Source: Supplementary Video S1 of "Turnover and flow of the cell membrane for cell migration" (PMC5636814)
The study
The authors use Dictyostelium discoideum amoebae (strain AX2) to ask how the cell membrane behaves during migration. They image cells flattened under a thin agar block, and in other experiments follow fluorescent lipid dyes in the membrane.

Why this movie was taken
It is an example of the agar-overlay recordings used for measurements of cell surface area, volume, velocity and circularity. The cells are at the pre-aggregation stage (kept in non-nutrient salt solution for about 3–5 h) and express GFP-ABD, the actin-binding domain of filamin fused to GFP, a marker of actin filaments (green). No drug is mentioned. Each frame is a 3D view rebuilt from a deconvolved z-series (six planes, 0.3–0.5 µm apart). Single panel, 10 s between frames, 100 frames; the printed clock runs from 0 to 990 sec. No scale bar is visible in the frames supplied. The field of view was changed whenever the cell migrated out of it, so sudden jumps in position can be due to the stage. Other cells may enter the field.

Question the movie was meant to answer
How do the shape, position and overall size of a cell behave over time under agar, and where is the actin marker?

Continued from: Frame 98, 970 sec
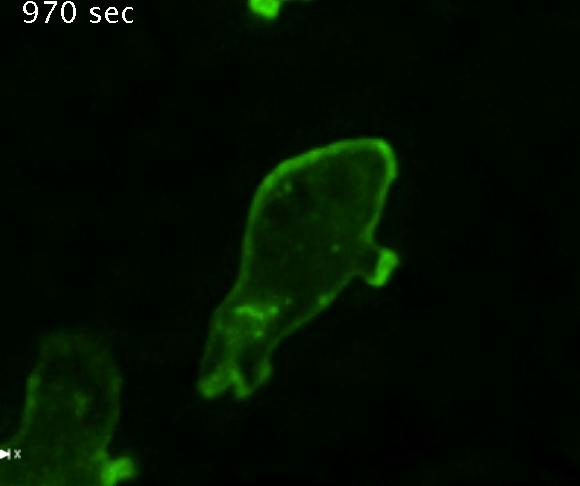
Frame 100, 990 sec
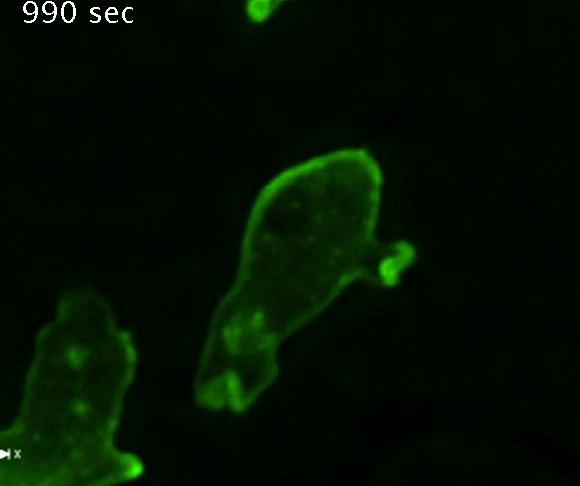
The cell ends the recording still pairing rear contraction with front growth. The thick rear cortex and its corner draw in while the front advances by a similar small amount, and the area inside the outline changes by less than 1%. A dim round area grows again beside the rear cortex, as a refilling contractile vacuole would.

The front smooths its outline: its inner side bump is absorbed into a broader margin, and the cleft narrows to an actin-rich line beside a folded sheet. That resembles the earlier cleft closure, but whether the arms fuse or merely fold together is unresolved. Behind it, the actin band gives way to a loose cluster of foci, perhaps a ventral patch or a remodelled ruffle.

The flank knob keeps pushing outward on an actin-poor neck, and by 990 s its cap bends into two lobes. This supports a growing pseudopod and possibly a new rival front. Released rear membrane could feed it, but an actin marker cannot show that supply.

A neighbour extends a thin-rimmed front ahead of its shoulders, either a weakly labelled pseudopod or a bleb.

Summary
This Dictyostelium cell crawls by repeatedly growing rival fronts, keeping one and converting the loser into rear. The probe marks ruffled or capped protrusions, while a thick, smooth actin cortex wraps the retracting rear, where myosin II probably contracts (it is not labelled).

The original tail withdraws from 0 to 120 sec as two fronts stretch the cell. The outer-flank front loses and becomes the tail by 160 sec. From 180 to 300 sec the cell is compact and advances in steps, its rear slipping forward as apparent anchors yield. A lower lobe loses between about 350 and 500 sec, an upper projection collapses by 690 sec, and another is absorbed into the rear by 970 sec. At 990 sec the lower front coexists with a new flank knob. A dim round area near the rear comes and goes (clear at 240–250, 320–340, 440–490, 590–610, 740–750, 830–870 and 970–990 sec), which suits a contractile vacuole, though it is unmarked.

Membrane is unlabelled, so neither its transfer nor its exchange by endocytosis and exocytosis is shown here.

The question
Shape changes widely: the cell is bent at 0 sec, stretched between two fronts at 120, compact at 300, branched at 620, and elongated with a side knob at 990. Its long axis varies about 1.7-fold and its outline length by more than a quarter. Overall size hardly changes: the area inside the outline varies by only about 1–2% (standard deviation), with small losses where the cell meets the edge of view. This is a projected area; thickness, total surface and volume were not measured. Other work from agar-flattened cells reports nearly constant total surface during migration, no wrinkles in electron microscopy, and membrane renewal with a half-life near 5 min (PMC7156592), so exchange is a likelier supply than unfolding. The cell's centre moves about 3% of its length every 10 s; recentring at 410 and 710 sec hides total travel. Actin is seen in a continuous cortex, usually thickest at the rear, in dense protrusion caps and folds, and in changing internal foci and rings (120, 300, 990). Filamin probes favour the rear and side cortex and can miss front actin in polarised starved cells (PMC2275727), so a dim front is not proof of little actin.

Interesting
First, losing fronts become rear-like (150–160, 400–500, 600–690 and 900–970 sec). Protrusive actin may give way to contractile cortex. I am confident of the shape switch, less of its mechanism, because the probe itself prefers rear cortex. Imaging myosin II with a Ras or PIP3 reporter and a second actin marker would show which changes first.

Second, several internal actin patches open into rings or break into foci and vanish while the cell slides past (320–400, 410–540 and 780–930 sec). They may be ventral, substrate-linked structures. Ordinary ventral actin dots last only 15–20 s (PMC9197732) and this probe leaves macropinosomes after about 42 s on average (PMC2275727), so these longer-lived patches may be ventral actin waves or open cups. I am moderately confident they are ventral, since some foci drifted. TIRF with a PIP3 reporter and a fluid dye would test this; paxillin foci are distinct from actin dots, so that marker alone would not.

Third, actin clusters seem to move inward from two losing fronts as their tips turn smooth (590–620 and 940–960 sec), and a cleft between front arms appears bridged by 670 sec and replaced by one lobe at 690. Either could internalise membrane, or the actin may simply disperse and re-form and the arms overlap. My confidence in uptake is low. Dextran in the medium, a membrane marker and faster z-stacks would decide.

